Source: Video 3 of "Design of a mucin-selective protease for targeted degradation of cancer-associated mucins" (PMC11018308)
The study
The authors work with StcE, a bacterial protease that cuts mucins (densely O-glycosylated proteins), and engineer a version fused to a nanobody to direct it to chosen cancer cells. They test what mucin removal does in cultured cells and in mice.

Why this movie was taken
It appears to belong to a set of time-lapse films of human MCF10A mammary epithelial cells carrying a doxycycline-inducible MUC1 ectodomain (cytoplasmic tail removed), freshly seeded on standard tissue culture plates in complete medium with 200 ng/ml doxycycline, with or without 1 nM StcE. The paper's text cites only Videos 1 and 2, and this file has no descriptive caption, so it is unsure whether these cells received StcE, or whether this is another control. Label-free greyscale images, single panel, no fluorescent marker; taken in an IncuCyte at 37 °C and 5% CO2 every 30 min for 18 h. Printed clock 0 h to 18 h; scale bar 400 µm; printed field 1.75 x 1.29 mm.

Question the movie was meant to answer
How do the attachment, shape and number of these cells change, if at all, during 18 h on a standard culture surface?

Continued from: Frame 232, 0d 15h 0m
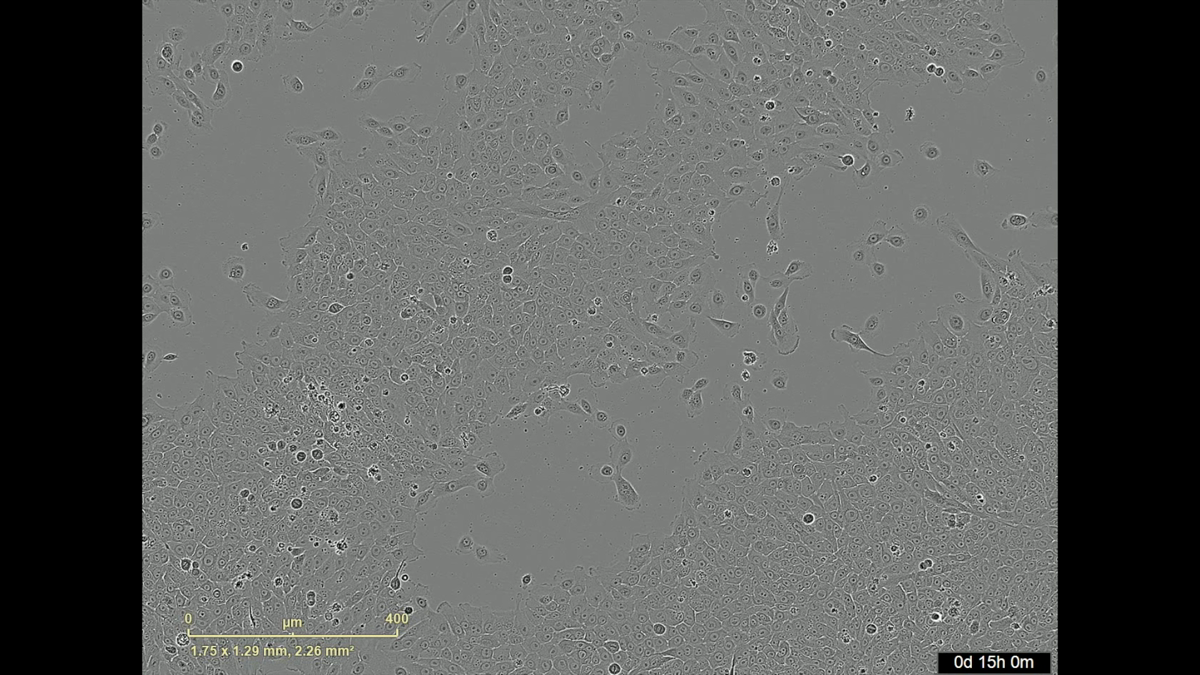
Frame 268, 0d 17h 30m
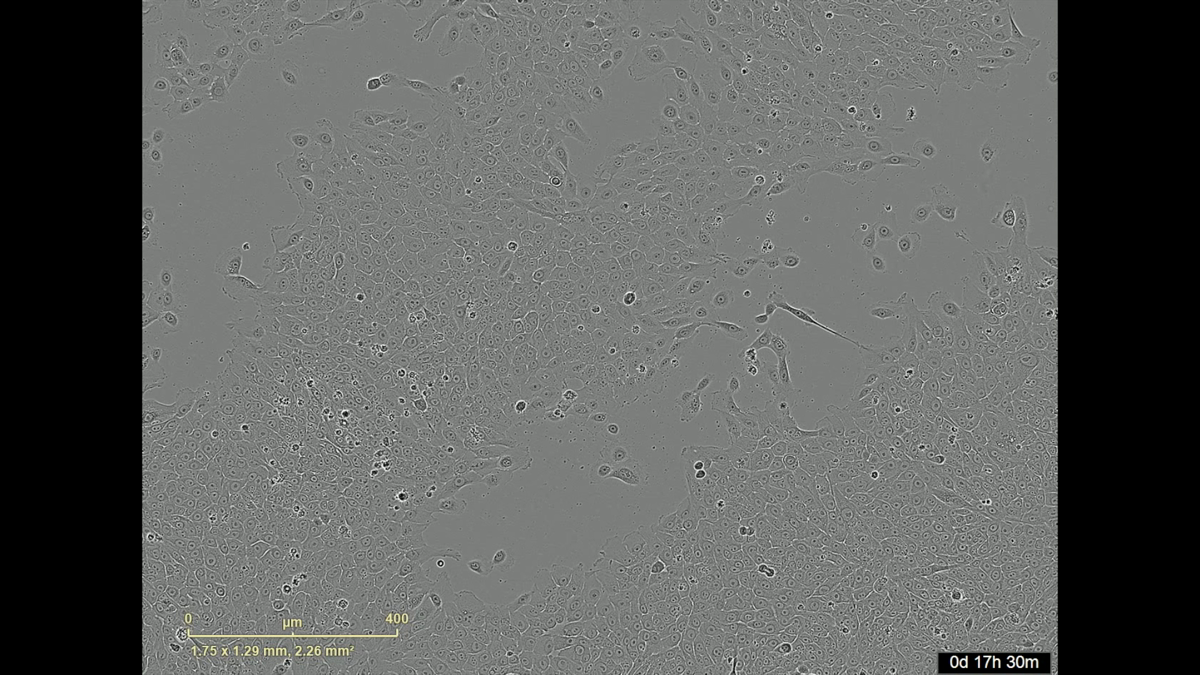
Division is now adding cells inside the sheets while motile cells work across the remaining gaps. In the left raft, a cell was rounding by 16h, fully round at 16h 30m, cleft in two at 17h, and replaced by flat cells at 17h 30m. Higher in that raft, a second cell was round at 16h 30m with a straight bar across its middle, probably a metaphase plate, and became two apposed, angular cells by 17h. A third showed the same bar at 16h, was two round cells at 16h 30m and flat by 17h. One cell at the lower sheet's margin has just become a doublet. This repeated sequence strongly supports mitosis, with daughters rebuilding adhesions within about half an hour to an hour.

In the open area, the spindle cell's body moved farther from the lower sheet over 2.5 h, drawing a thin process to roughly 200 µm overall. That process is probably a trailing tail still held by adhesions. The facing sheet margins inch closer, but the large gaps remain open.

Granular remains in the left raft keep shifting and breaking up, so some death continues. None of this reveals StcE status.

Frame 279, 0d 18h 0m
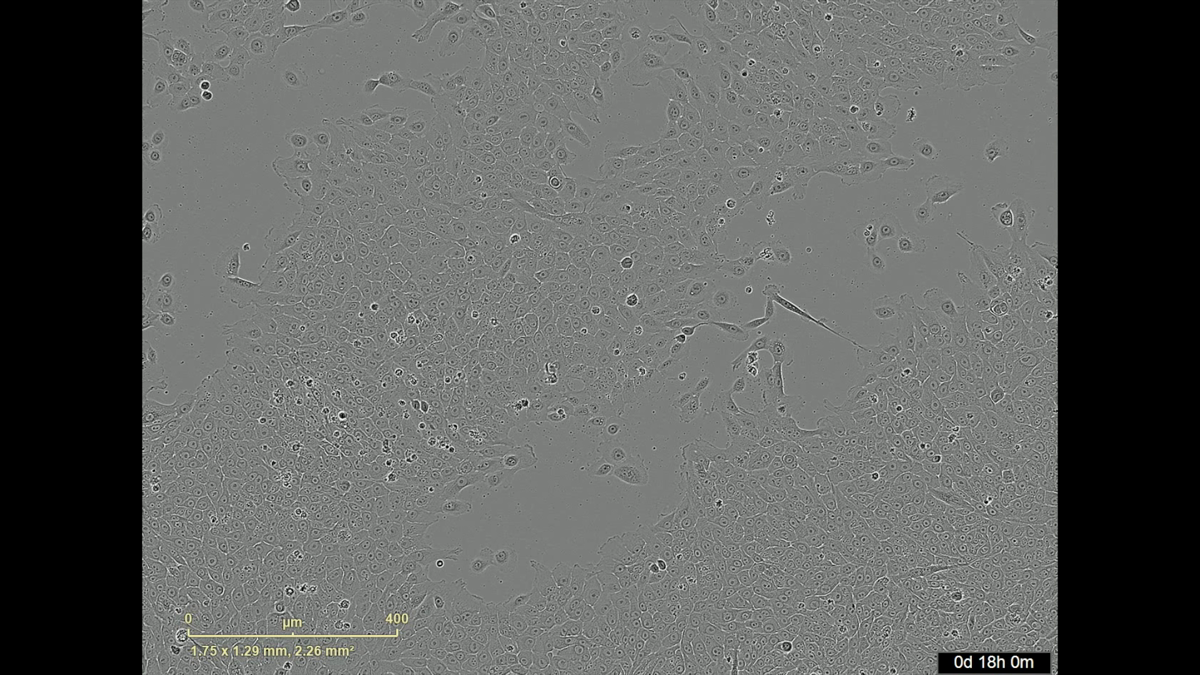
The sheets end the recording firmly attached and still dividing. At the lower sheet's margin a round cell has become a doublet, while the doublet there at 17h 30m has given way to flat cells, as have two others deeper in the sheet. In the left raft, a ragged round cell is replaced by two apposed ones, a weaker candidate for division. Nearby, the granular heap has scattered, so dead remains are probably still being shed.

Between the sheets, the spindle keeps its long process, and a narrow chain of elongated cells now seems to link it to the central raft. Earlier links broke, so this contact may not last.

Over 18 h, these cells went from round and drifting to anchored by about 1.5 h, mostly spread within 5 h, then crawling and dividing in cobblestone sheets. Any mucin barrier did not prevent lasting adhesion. In the companion film of this set, roughly half the round cells are still there at 18h, so such complete spreading is not seen in both cultures. StcE cleavage here, low MUC1 or another difference between the cultures could explain it; treatment labels are needed.

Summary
These MCF10A cells went from loose suspension to an adherent, dividing epithelium in 18 h. At 0 h nearly all were round and evenly spaced, and until about 1 h the rafts drifted and rearranged. A minority of isolated cells held their places from 0.5–1 h, and by 1.5 h the rafts held their outlines and cells began to flatten. By 2 h many were angular or spindle-shaped, and by 5 h round cells had fallen to under about a tenth of the starting count. Integrins binding adsorbed matrix, with actin pushing the margins outward, would explain this sequence, and cadherin junctions probably then joined neighbours, though no molecule was labelled. From 5.5 h margin cells extended and retracted while sheets stayed put. Cells repeatedly rounded, split and reflattened, probably from 5–5.5 h and clearly at 10–10.5 h; at 13.5 h and 16–16.5 h a bar like a metaphase plate could be seen before cells split. Granular clusters persisted, broke up or disappeared, fitting death and release or engulfment. By 18 h cobblestone sheets had advanced and narrowed the gaps, through crawling, spreading and division.

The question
The movie answers attachment and shape clearly, and number only partly. Lasting attachment begins in some isolated cells by 0.5–1 h and in the rafts between 1 h and 1.5 h; the 0 h, 2 h, 5 h 30 min and 18 h frames show round cells becoming spread, then cobblestone sheets. Total number cannot be compared with 0 h because cells drifted and the field slipped about 50 µm by 1 h. Later divisions (10–10.5 h, 13.5–14 h, 16–17.5 h) and fuller sheets at 18 h suggest growth, but deaths also occurred and spreading enlarges the covered area. The companion film, supplied as both Video 1 and Video 2 with identical images, behaves differently: few of its cells have spread by 3 h, and roughly half its round cells remain at 18 h. That contrast is what a mucin barrier present there and relieved here would give, so StcE or absent MUC1 in this culture is plausible. Neither film is labelled, and the companion culture is denser, so the cause stays unproven.

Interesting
First, this culture spreads far faster and more completely than the companion film, where many round cells still lie among and over flat ones at 18 h. I am confident of the difference and unsure of its cause. Matched density, with MUC1 stained before and after StcE and with an inactive enzyme as control, would test it.

Second, isolated cells seem to grip first (some by 0.5–1 h) yet many spread after the rafts (2–3.5 h), so holding on and flattening are separate steps. Shared matrix, contact or uneven MUC1 could explain the lag. I am moderately sure of the lag and unsure of the cause. Staining live cells for MUC1, then relating its level to spreading time on bare and matrix-coated plastic, would separate these.

Third, granular remains gathered on the sheets, and one heap compacted and vanished (8–9.5 h) leaving flat cells beneath. This may be extrusion, engulfment or simple washing off. I am confident it disappeared, but not of the route. Caspase and membrane-integrity dyes, with pH-sensitive labelling of dying cells and faster imaging, would tell.

